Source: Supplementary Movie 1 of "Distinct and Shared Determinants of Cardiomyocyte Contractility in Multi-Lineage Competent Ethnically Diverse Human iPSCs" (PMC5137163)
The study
The authors differentiate several human induced pluripotent stem cell lines, and the human embryonic stem cell line H9 (WA09) as a comparison, into several cell types including cardiomyocytes. They compare the lines' cardiomyocytes and their gene expression. The cardiac protocol uses a GSK3 inhibitor (CHIR99021) at an early step; its dose and exposure time were adjusted for individual lines.

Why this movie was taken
It shows an ordinary dish culture of H9-derived cells put through the cardiac protocol and grown on a Matrigel-coated dish, by about day 15. Other movies in the set show cells in patterned microwells; no microwells are visible here. Single panel, phase microscopy, no fluorescent marker or stain, so brightness does not report any particular molecule. Playback is stated to be at real speed (1X). The frame interval and total duration are not stated, and there is no printed clock or scale bar. The paper's methods list a 10× objective for phase images.

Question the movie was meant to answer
Is there any contractile movement in this culture and, if so, where in the field is it and what does it look like over time?

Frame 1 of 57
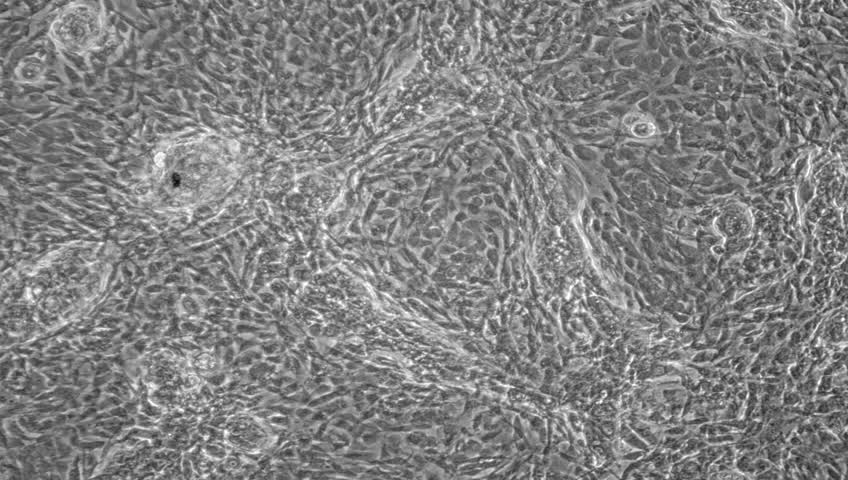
These H9 human embryonic stem cells have been pushed toward heart muscle: inhibiting GSK3 with CHIR99021 stabilises β-catenin and, in protocols of this kind, drives the cells into mesoderm, from which cardiac progenitors and then cardiomyocytes arise. By about day 15, cardiomyocytes from such protocols often beat without any external pacing. Membrane currents and calcium cycling trigger each action potential, calcium released from internal stores lets myosin pull on actin in the sarcomeres, and gap junctions pass the excitation to neighbours, so coupled cells shorten together and tug passively on whatever they adhere to. The movie asks whether this sheet contains such cells, and where.

The culture is now a confluent, uneven tissue. Compact polygonal cells pave a central island, bordered by bundles of elongated, aligned cells that meet in ridges, while rounded mounds rise where cells have probably piled into several layers. This mixture suggests more than one cell type, perhaps cardiomyocytes alongside fibroblast-like or other stromal cells, but phase contrast comes from thickness and refractive index and cannot assign identity. One still frame also cannot tell a resting cell from a contracting one; displacement that recurs and reverses would be the evidence for beating.

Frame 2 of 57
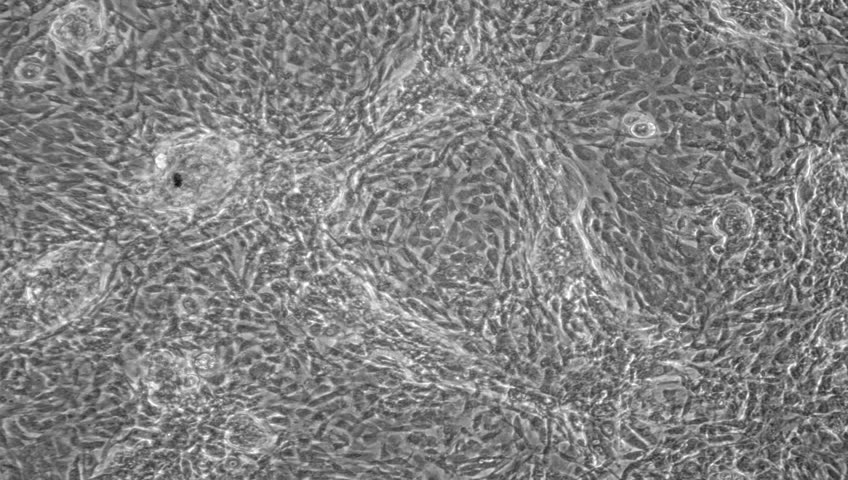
Several thick parts of the tissue have shortened at once. The mound beside the central island draws in on itself: its flank with the dark inclusion and bright body moves toward the island by about a fifth of the inclusion's width, while its island-facing flank moves the opposite way. The granular band along the island's near, lower border gathers toward its own middle, and the granular tissue inside the far ridge shifts toward that ridge. The neighbouring oval mound and the small clusters beyond the lower round cell move too. The polygonal island, the thin sheet and the isolated rounded cell hold their places, so this is not drift of the dish.

Movement from opposite sides toward the inside of each patch suggests that the patches generate the force themselves. Cardiomyocytes in these piled-up regions are probably shortening, and the inclusion is a passive marker carried along. Cells keep their neighbours, so nothing suggests migration. One step cannot yet separate a beat from a lasting change in tension; a return followed by repeats would decide it.

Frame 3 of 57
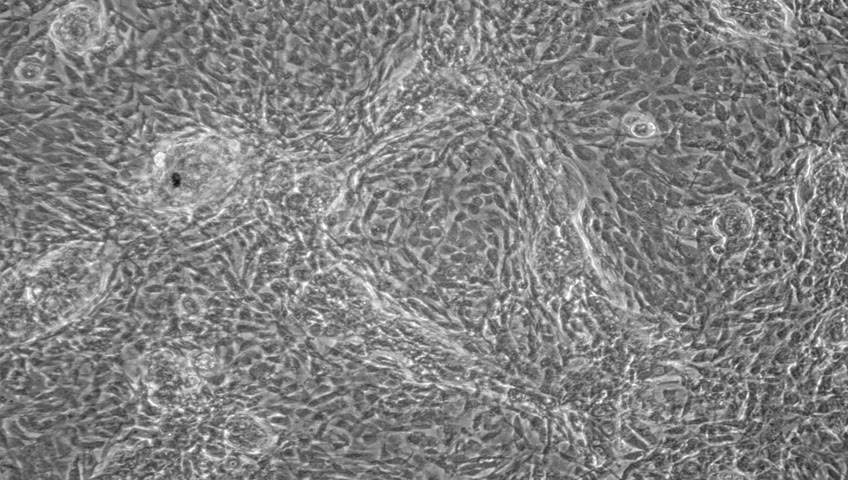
Every patch that had moved now lets go together. The mound's two flanks spread apart again, the inclusion returns to its starting place, and the granular tissue at the island's near and far borders slides back, as do the oval mound and the small clusters. The flat island, the strand below the mound and the lower round cell scarcely moved in either step.

A return this complete fits elastic tissue that was briefly loaded and released. Cardiomyocytes in the thick patches are probably relaxing: in such cells SERCA and sodium–calcium exchange clear cytosolic calcium, myosin lets go of actin, and stretched neighbours and matrix spring back. Full recoil within a single frame means that relaxation is fast compared with the frame interval, so the intermediate phases go unseen. One cycle shared by many separate patches is already good evidence for contraction, but a rhythm needs repeats along the same path.

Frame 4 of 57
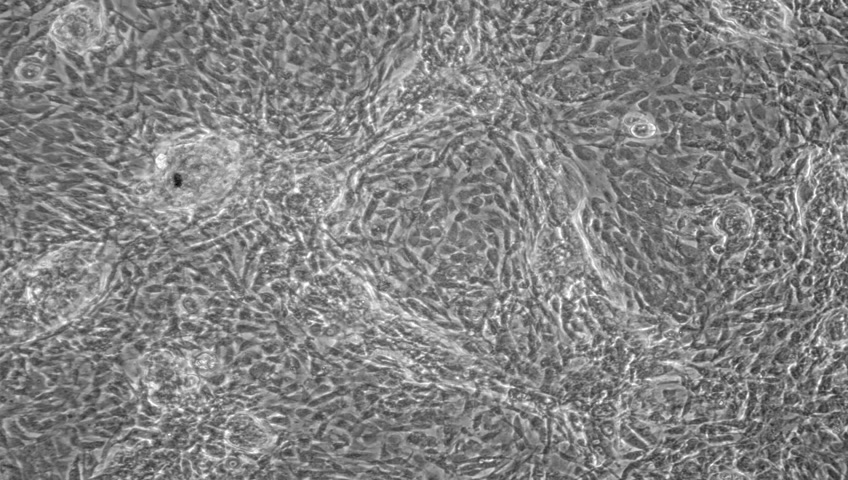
The thick tissue contracts a second time, along the same paths and more widely. The mound again converges on its own interior, the near granular band gathers toward its middle, and the granular tissue inside the far ridge shifts toward the ridge, which itself stays anchored. A thick patch beyond the isolated rounded cell, still at rest during the first contraction, now moves strongly, while the small clusters beyond the lower round cell are slightly less displaced than before. The isolated cell is nudged only a little, and the island's middle stays still.

This recurrence supports beating. Far-border tissue moves away from the island while the mound's inclusion moves toward it, so no single source in the island is pulling everything inward; each thick patch has its own centre of shortening. Cardiomyocytes there are probably re-excited by a fresh calcium rise. The differing balance between patches suggests that this frame caught a different moment of the beat, but order and rate cannot yet be read.

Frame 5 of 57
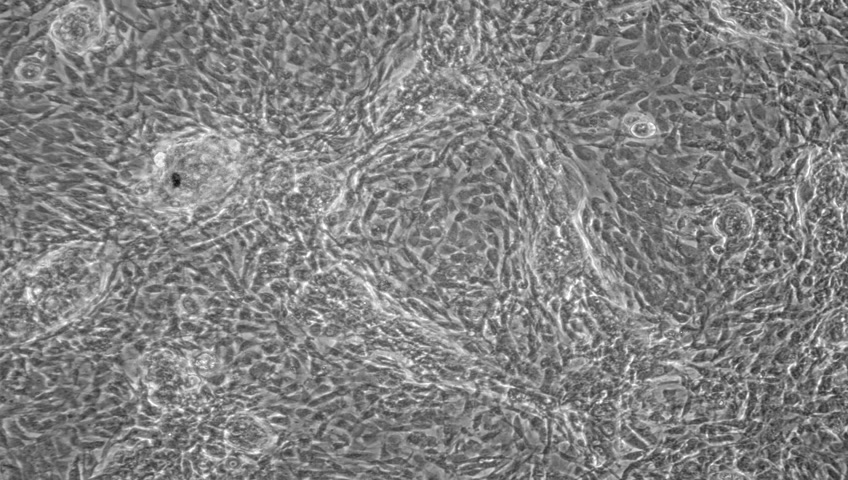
The thick patches relax together a second time. The mound's inclusion and bright body return to rest as its flanks part, and the granular tissue of both island borders slides back, as does the patch beyond the isolated rounded cell. The polygonal cells in the island's middle hold position and shape throughout, so if they contain contractile cells they shorten too weakly to see here.

Granular texture in the far border also becomes slightly crisper on release. The change is far smaller than the displacement and does not occur in the flat island, which argues against a focus shift over the whole field. Cardiomyocytes in the thick tissue may change height as well as length, thickening when cross-bridges form and thinning when calcium falls. Pull and full return have now happened twice in the same places, as expected of muscle beating against elastic, adherent surroundings.

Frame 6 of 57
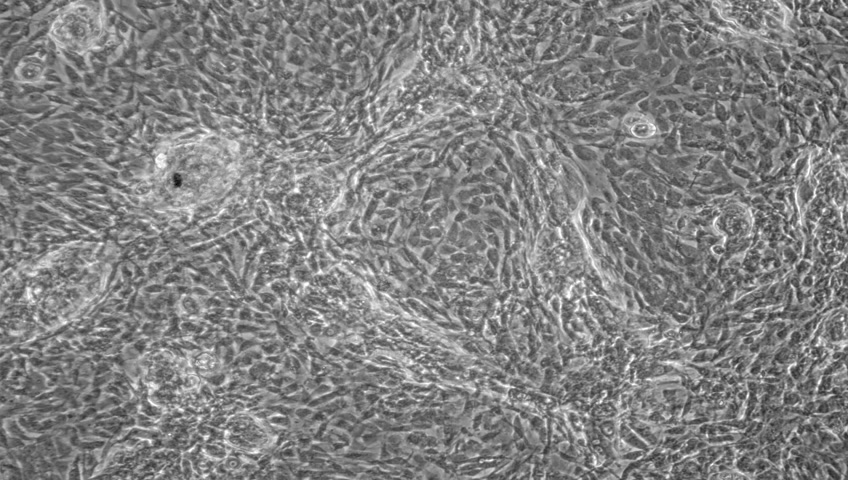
The culture contracts a third time, with the patches again in a different balance. The small clusters beyond the lower round cell are now less than half displaced and the oval mound about two-thirds, while the mound beside the island and the near granular band are a little short of their strongest pull. The far border is nearly at its peak, and the patch beyond the isolated rounded cell reaches its strongest displacement so far. The island's middle and the bright ridge stay in place.

The three contractions share paths but not relative strengths: the clusters were strongest first and the patch beyond the isolated cell last. If excitation reaches the clusters earlier, cardiomyocytes there would already be relaxing while the distant patch is still fully shortened. That would mean each frame samples a slightly different phase of a travelling beat. Independent pacing of separate patches is not excluded, and sparse sampling leaves the rate unknown.

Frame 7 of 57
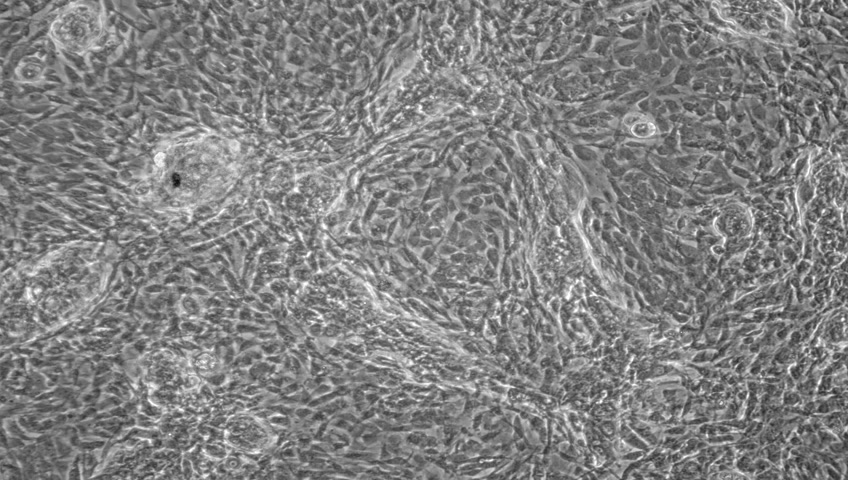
All the contracting patches relax a third time. The mound's flanks part and its inclusion returns to rest, and the near and far granular bands, the oval mound and the patch beyond the isolated rounded cell recoil in the same step. The polygonal island cells hold their places.

Cardiomyocytes in the thick tissue are probably lengthening as calcium is pumped away and cross-bridges detach, while the adherent sheet and matrix pull them back to the same resting shape. That shape is recovered fully each time, so the load is elastic and nothing has been rearranged. Pull and release falling on alternate frames need not mean that the beat lasts exactly two frames. A beat of almost that length, seen slightly earlier or later in its course each time, would look the same and would also explain why the balance between patches has drifted over three contractions.

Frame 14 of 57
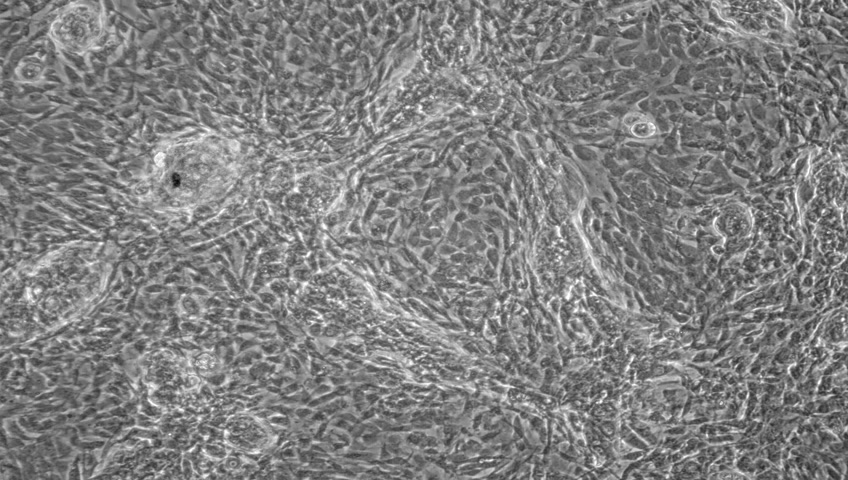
The culture shows one more, weaker contraction at the start of this interval and then stays at rest. In frame 8 the mound and both granular borders move a little under half as far as at their peak, the small clusters beyond the lower round cell hardly move, and the patch beyond the isolated rounded cell is still strongly displaced. Two frames later only that patch keeps a trace of displacement. From then to frame 14 every patch sits in its resting shape, and the island's polygonal cells do not change.

The contraction therefore fades gradually over alternate frames, and it fades last in the patch beyond the isolated cell. Cardiomyocytes could be entering a real pause, with calcium low and few cross-bridges attached. Equally, a beat slightly shorter or longer than two frames would by now have slipped so that every frame falls in diastole. The complete return with all neighbours kept confirms elastic contraction without remodelling.

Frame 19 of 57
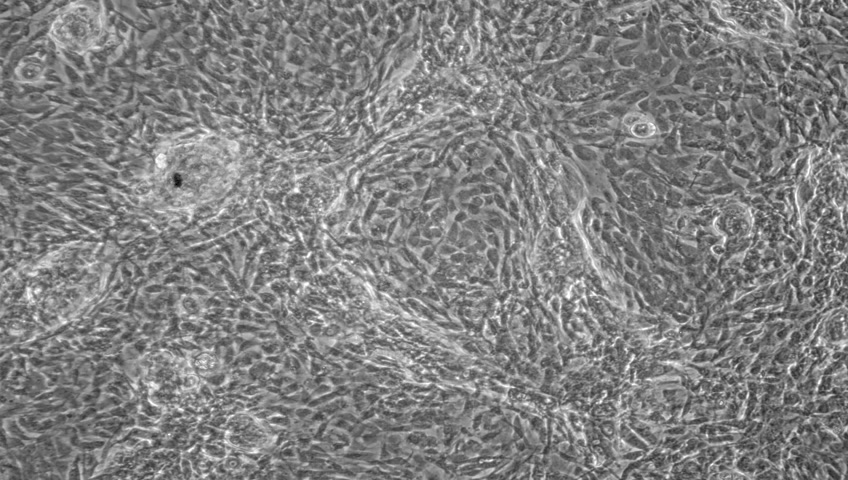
Contraction returns after the quiet spell, beginning among the small clusters beyond the lower round cell. In frame 17 those clusters are already near full displacement and the oval mound about half, while the mound beside the island moves only about a third of the way and the patch beyond the isolated rounded cell not at all. Everything is at rest again in frame 18. In frame 19 the mound and both island borders are strongly contracted, but the distant patch has barely started. The flat island stays still.

Frame 17 probably catches excitation after it has reached the clusters and before it has recruited the rest, which supports spread through coupled cells rather than simultaneous firing.

The pulls now fall on odd frames, whereas earlier they fell on even ones. A steady beat slightly different from two frames predicts this switch and the quiet spell before it, so that spell may be sampled diastole rather than a pause.

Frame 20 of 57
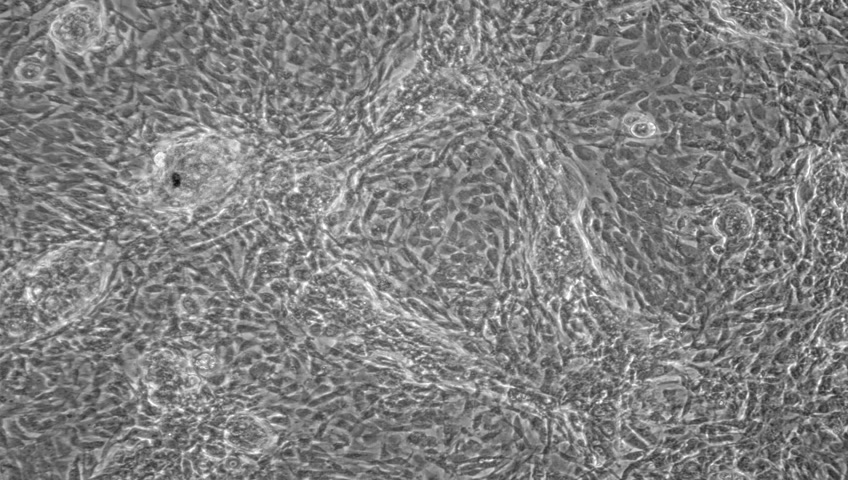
The culture relaxes completely again. The mound's inclusion and bright body return to rest as its flanks part, and the near and far granular bands, the oval mound and the small clusters all recoil in the same step. The strand below the mound, the lower round cell and the flat island hardly move, so deformation stays within the thick patches and their immediate edges.

Cardiomyocytes within these patches are probably lengthening as calcium is pumped back into stores and cross-bridges detach. The mound and the island's borders are separate sites of shortening, because each converges on its own interior and the thin tissue between them is largely still. The patches are nevertheless released within the same frame, so something coordinates them; electrical coupling through thin tissue is more likely than mechanical pulling across it. The frame interval still hides the course of relaxation.

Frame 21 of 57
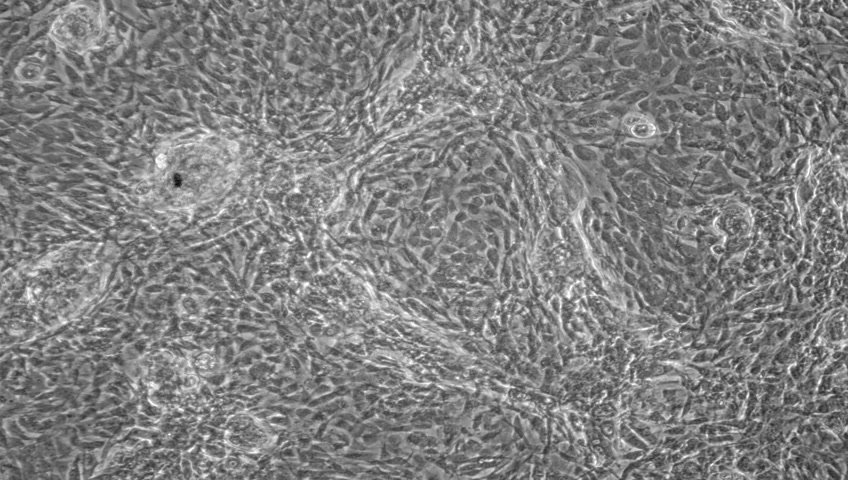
The thick tissue contracts at full strength, in almost the same pattern as the strongest contraction near the start. The mound converges on its interior, carrying its inclusion about a fifth of its width toward the island, and the near and far granular bands shorten fully. The patch beyond the isolated rounded cell, nearly at rest two frames ago, is now almost fully displaced, while the small clusters beyond the lower round cell have begun to fall back. The strand below the mound, the lower round cell and the nearest island cells stay essentially fixed.

Lead by the clusters and lag in the distant patch repeat the order of the first series. Excitation probably crosses the quiet tissue through gap junctions, reaching cardiomyocytes in one thick patch after another; independent pacemakers would be unlikely to keep this order. Cells between the patches may conduct without visibly shortening, either as weak cardiomyocytes or as coupled non-muscle cells.

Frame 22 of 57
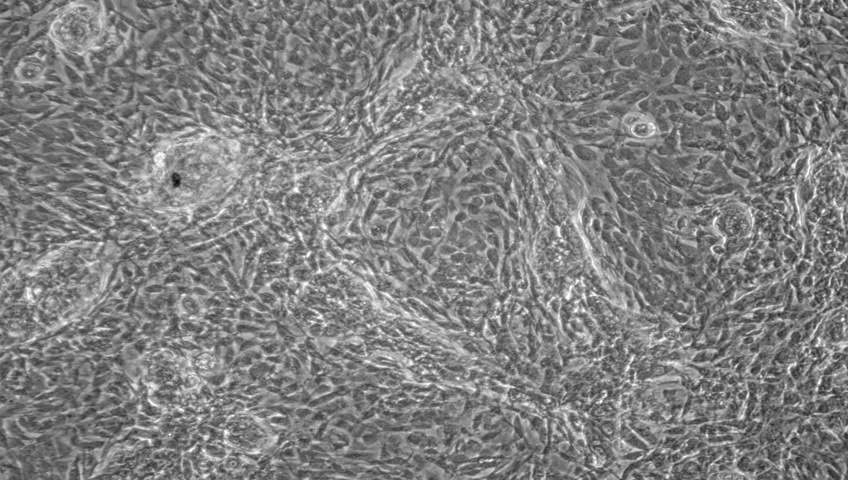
All the contracting patches relax again within one frame. The mound's inclusion and bright body return to rest, the bright-tipped cell between mound and island follows by about a quarter of that distance, and the strand, the lower round cell and the island cells stay put. Displacement that fades with distance fits elastic recoil around cardiomyocytes in the mound, probably as calcium returns to stores and myosin releases actin.

The granular band along the island's near, lower border slides apart from its middle and regains a slightly crisper texture, and one rounded cell there loses its distinct outline. The granular tissue inside the far ridge and the patch beyond the isolated rounded cell recoil in the same step. These patches are moving, not merely changing contrast, so the texture change is probably a by-product of cells changing height as they lengthen. Full return to one resting shape shows that no strain is accumulating.

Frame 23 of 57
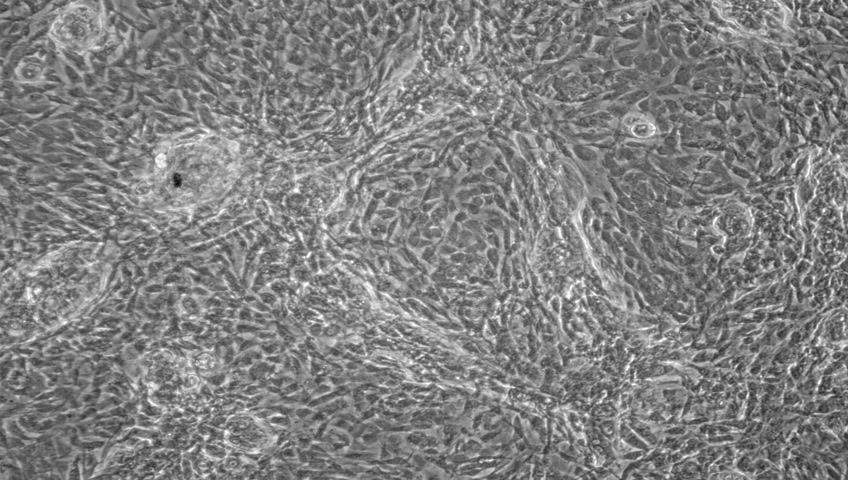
The tissue contracts again, with the balance shifted further toward the later patches. The mound and the near granular band reach about three-quarters of their peak and the far border somewhat more. The small clusters beyond the lower round cell are down to a third, while the patch beyond the isolated rounded cell is at its strongest. The strand, the lower round cell and the flat island do not move.

The near granular cells shift toward the middle of their band, lose some crisp texture, and one rounded cell among them gains an outline. Cardiomyocytes there are probably shortening and thickening together as cross-bridges form.

The clusters are recovering while the distant patch is still fully shortened, as in the third contraction of the opening series. The same sequence of patterns in both series is hard to explain by flicker or compression and fits successive samples of one repeated, travelling beat.

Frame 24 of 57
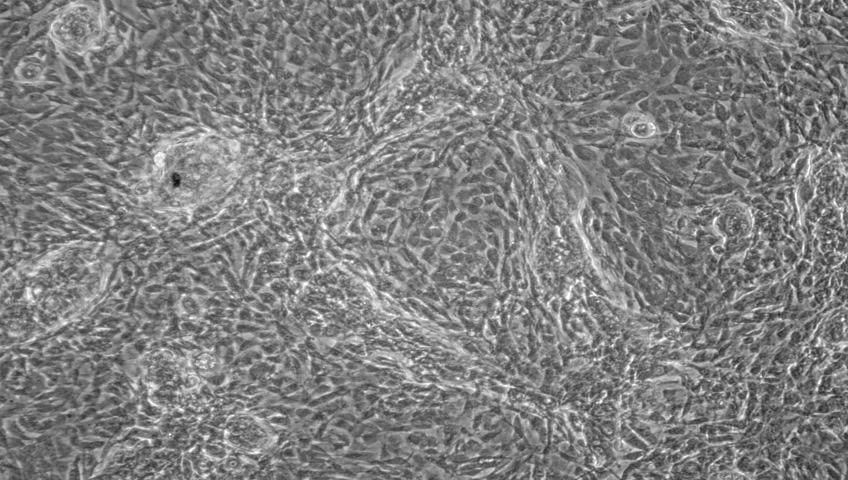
The culture relaxes once more, and every thick patch returns to its resting shape. The mound's inclusion and bright body slip back from the island, the near granular band spreads from its middle, and the bright granules inside the far ridge move back from the ridge toward the island. The patch beyond the isolated rounded cell, fully shortened one frame ago, also recoils completely. The polygonal island cells keep their outlines and positions.

Cardiomyocytes in these patches are probably lengthening as calcium falls and cross-bridges detach. Even the last patch to contract is back at rest by the next frame, so the whole wave of shortening and relaxation finishes within about one frame interval. The frames are too sparse to follow any single beat from start to end; its shape has to be pieced together from successive alternate frames.

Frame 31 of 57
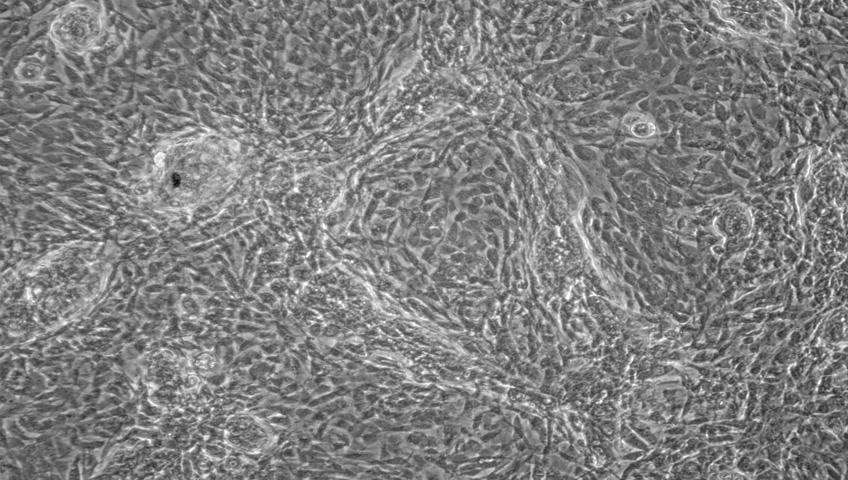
The tissue shows a last partial contraction and then settles. In frame 25 the mound and near granular band move about a quarter to a third as far as at their peak, the far border slightly more, and the small clusters beyond the lower round cell not at all. The patch beyond the isolated rounded cell is still well displaced, and it alone retains a trace in frame 27. From frame 28 to 31 all patches rest. The island's polygonal cells do not visibly change.

This is the same gradual fade, in the same order of patches, as after the opening series. Cardiomyocytes may have paused, but a pause would not explain why each series ends with smaller and smaller pulls that vanish first where they began. A steady beat sampled slightly less than once per half-cycle slip would: successive alternate frames land later in relaxation until all of them fall in diastole. The quiet therefore need not mean that beating stopped.

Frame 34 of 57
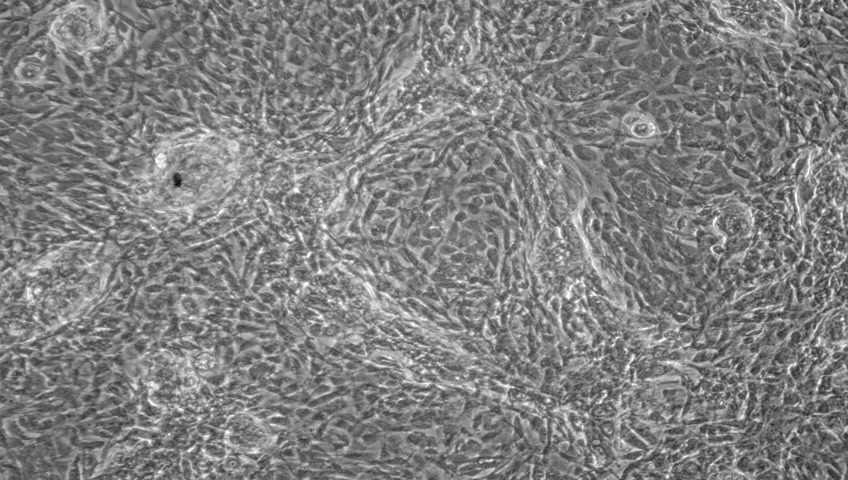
Contraction reappears, again starting in the small clusters beyond the lower round cell. In frame 32 those clusters are about half displaced and the oval mound beside them about a quarter, while the mound with the inclusion, both granular borders and the distant patch are still at rest. Frame 33 shows almost complete rest. In frame 34 the clusters and oval mound are fully contracted, the mound with the inclusion and the near granular band are strongly so, the far border less, and the patch beyond the isolated rounded cell has not begun. The flat island barely changes.

Frame 32 is the clearest view yet of contraction beginning in one region. Excitation probably starts at or near the clusters, or enters the field there, and spreads toward the island and beyond through coupled cells.

The pulls are back on even frames, another switch that a steady beat close to two frames predicts.

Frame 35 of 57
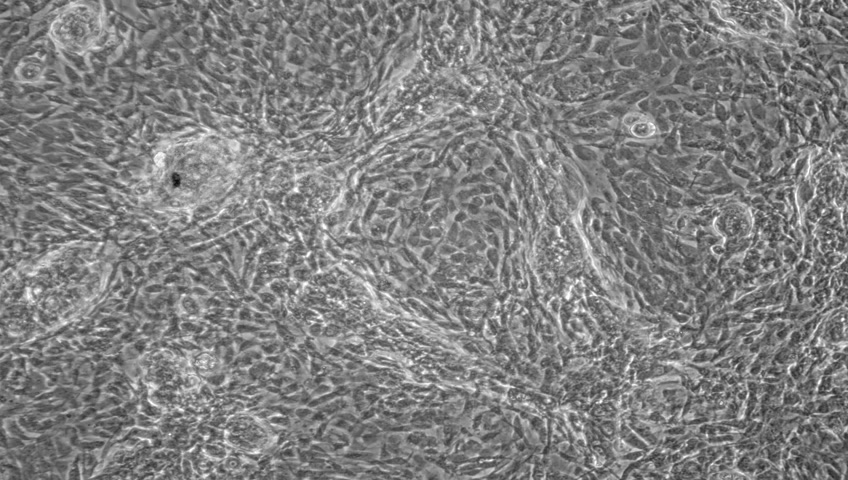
The culture relaxes from the last contraction. The mound's inclusion and bright body return to rest as its flanks part, and the oval mound, the small clusters and the granular tissue of both island borders recoil in the same step. The strand below the mound and the lower round cell stay fixed. Cardiomyocytes in these patches are probably clearing calcium and releasing cross-bridges, with the attached sheet and matrix restoring their length.

The patch beyond the isolated rounded cell was still at rest one frame ago and is at rest now. If the wave reached it, its whole contraction and relaxation fell between these two frames. Shared release in a single frame therefore says nothing against sequential activation; it shows only that the frame interval is longer than the delay between patches. The granular texture also sharpens slightly, as expected if cells become thinner as they lengthen.

